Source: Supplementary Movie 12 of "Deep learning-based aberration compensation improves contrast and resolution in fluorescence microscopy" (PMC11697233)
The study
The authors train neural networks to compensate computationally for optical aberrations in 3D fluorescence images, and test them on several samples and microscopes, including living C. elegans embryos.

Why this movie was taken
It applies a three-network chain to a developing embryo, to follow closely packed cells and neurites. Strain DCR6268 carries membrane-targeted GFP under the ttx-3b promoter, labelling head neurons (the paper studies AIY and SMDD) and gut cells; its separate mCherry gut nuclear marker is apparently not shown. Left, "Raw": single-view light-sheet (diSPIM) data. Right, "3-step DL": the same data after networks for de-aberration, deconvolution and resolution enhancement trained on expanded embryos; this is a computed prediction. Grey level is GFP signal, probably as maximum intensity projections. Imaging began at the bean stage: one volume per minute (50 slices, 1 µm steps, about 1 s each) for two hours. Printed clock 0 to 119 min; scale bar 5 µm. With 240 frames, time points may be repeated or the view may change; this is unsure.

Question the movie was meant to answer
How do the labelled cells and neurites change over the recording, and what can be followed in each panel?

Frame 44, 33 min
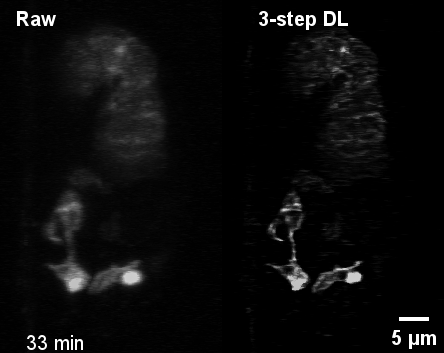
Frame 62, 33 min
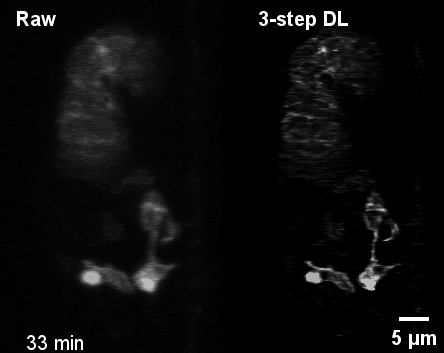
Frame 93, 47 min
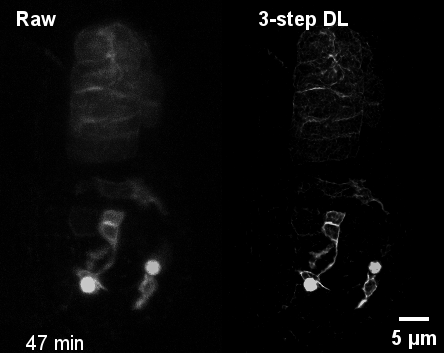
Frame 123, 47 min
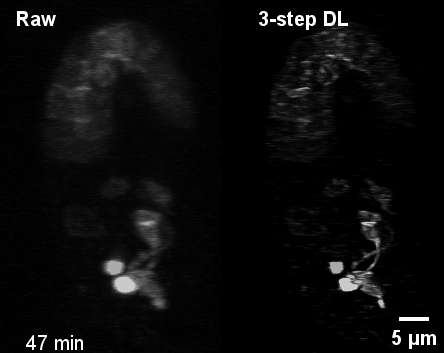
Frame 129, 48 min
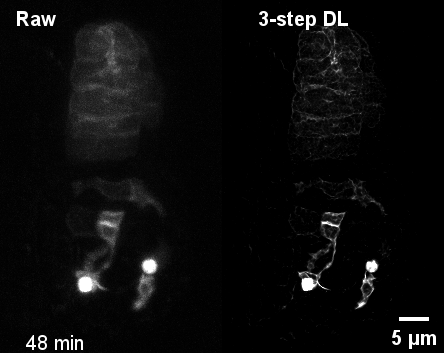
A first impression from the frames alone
The first condensed cell moves rearward past its neighbours after it rounds up. At 33 min the first and second bodies lie at almost the same level along the head. Rough readings from the contact sheets put the first nearer the gut by about 3 µm at 47 min, 4–5 µm at 56, 7 µm at 66–67 and 12–15 µm by 77–79, then roughly steady to 86 min. It ends level with or behind the neuron pair. Over the same period the pair, angular neuron and arching cell keep nearly constant axial distances from the second body. The offset is almost equal at 66 and 67 min although the body has swung to the other side, so rolling alone does not explain it. The notes compare levels only within single rolls and do not report this drift. A corpse is not expected to migrate, so it may be carried inside an engulfing cell (the faint elongated cell beside it is a candidate), dragged by moving tissue on that side, or not be a corpse at all.

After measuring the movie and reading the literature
One rounded head cell travels rearward past neurons
In one worm embryo, one of three head cells that ball up like dying cells then shifts about 16–18 µm toward the gut relative to the cell beside it, passing the AIY and SMDD neurons, but stills of a second specimen show no body that has done so.

Three labelled head cells in this C. elegans embryo abruptly become compact bright spheres: A at 27–28 min, B about 34, and C, beside A, at 59–62. They resemble dying cells, but no death marker was imaged.

What is missing comes first. Later time points have no 3D data, no engulfment marker and no general membrane label, and no other movie shows this reporter. The paper's Supplementary Fig. 35 offers stills from what looks like a second specimen: at its last time point 0 of 4 round bodies lies behind the AIY/SMDD-like cells. Stage matching is approximate, but this argues against a regular event.

Within the movie, one of three bodies clearly travels. Rotations of single volumes place A 1.2 µm behind B at 33 min and 2.8 µm at 47. Relative to C on the same side, A then moves back from about 4 to 21 µm, at 0.40 ± 0.02 µm/min from 48 to 89 min; the control pair B–C shows no trend, 0.07 ± 0.07. Distances in the plane grow equally, so tilt is unlikely to be the main cause. A draws level with AIY/SMDD at about 70 min and with the arching cell near the gut at about 81; Supplementary Fig. 36 shows the same positions without comment. Motion levels off near 90 min. Later readings during strong twitching are unreliable, and an apparent late shift of B is not counted.

A dims sharply at 60–64 min and stays dim from either side. That suits breakdown inside an engulfing cell, but A had already begun to move, so engulfment is not shown to be the cause. The faint elongated cell beside A accompanies it at first and is then left 8–12 µm in front, so it was not a constant carrier.

Carriage by an unlabelled cell or tissue remains the likeliest explanation, at about even odds. Pushing by neighbours, a living migrating cell and a body shed into the eggshell space remain open. Zebrafish skin cells are known to push dead cells about, and worm CAN neurons slip backward past neighbouring skin while AIY does not. I found no worm report of a travelling corpse in the searches made, and the source paper's text reports only neurite growth.

What is new is narrow: a measured rearward journey of one rounded cell in one embryo. Time-lapse of more embryos with death, phagosome and membrane markers would settle whether it recurs and what moves it.

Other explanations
1. Uningested corpse pushed by neighbours (zebrafish-like), about 15%. For: movement precedes dimming; faint cell abuts A. Against: steady 0.4 µm/min; the zebrafish paper selects pushed targets above 8.2 µm/min.
2. Living, actively migrating cell such as a CAN-like neuron, about 15%. For: CANs move backward faster than adjacent seam cells; only A of the three bodies moves; steady direction. Against: smooth sphere, extreme brightness, abrupt dimming, same look as B and C. No identity marker.
3. Body shed outside the embryo and moving in the eggshell space, about 15%. For: A is at the outer edge of the labelled region; embryo surface unlabelled. Against: follows the rolls, steady.
4. Uneven stretching of the head or forward movement of the neurons with A left in place: the same relative motion in another frame; it overlaps the best explanation. Stretching alone cannot reorder A with respect to the pair and arching cell.
5. Tilt, roll, projection: unlikely to be the main cause (same-side slope, B–C control without trend, agreement of opposite views at 77/79 and 78/81), though 3D was measured only at 33 and 47.
6. Identity swap or network artefact: rejected (continuous following; raw panel).

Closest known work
PMC13522565 (opened, passages): zebrafish epithelial arms push apoptotic cells, which disperse without own motility. Same: dead cells displaced by other cells. Differs: species, speed, scattered versus steady rearward.
PMC4764590 (opened, passages): untwisted C. elegans embryos; AIY moves with neighbouring seam cells, CANs migrate backward faster. Same: organism, overlapping stage, cells slipping past each other along the axis. Differs: live labelled neurons.
PMC5874040 (opened, passages): neuropil position invariant despite lax cell-body placement; no corpse passages found.
PMC6107104 (opened, no matching passage); PMC13692767 (opened, no match).
PMC11581207, PMC4922577, PMC10153301 (not opened): phagosome breakdown and acidification, leads only.
Left as new: the measured rearward travel of one rounded head body in one C. elegans embryo; its cause is not.

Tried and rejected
Rejected: swap with a later body; network artefact; depth as cause of dimming (equally dim from the opposite side at 78, 79, 81); faint elongated cell as constant carrier; constant pair–B spacing; plateau at 77–86. Withdrawn from the first draft: that body B repeats the behaviour. B–C is 11–14 µm at 106–109 against mostly 0–8 before, but this rests on 4 strongly twitching frames, and B–C has no trend before. Readings that went against A's drift: A–B only 7.5 at 75 and 9.8 at 83; A–C falls to 16.0 at 102 and then reads 26.5–31.2 at 107–108, so late values are unreliable. Supp Fig 35 goes against repetition. Automatic detection was unusable for A at 84 and at 103–106, and ambiguous after 109. Eight literature searches plus one more (35) gave no worm report of a travelling corpse; these search titles and abstracts only.

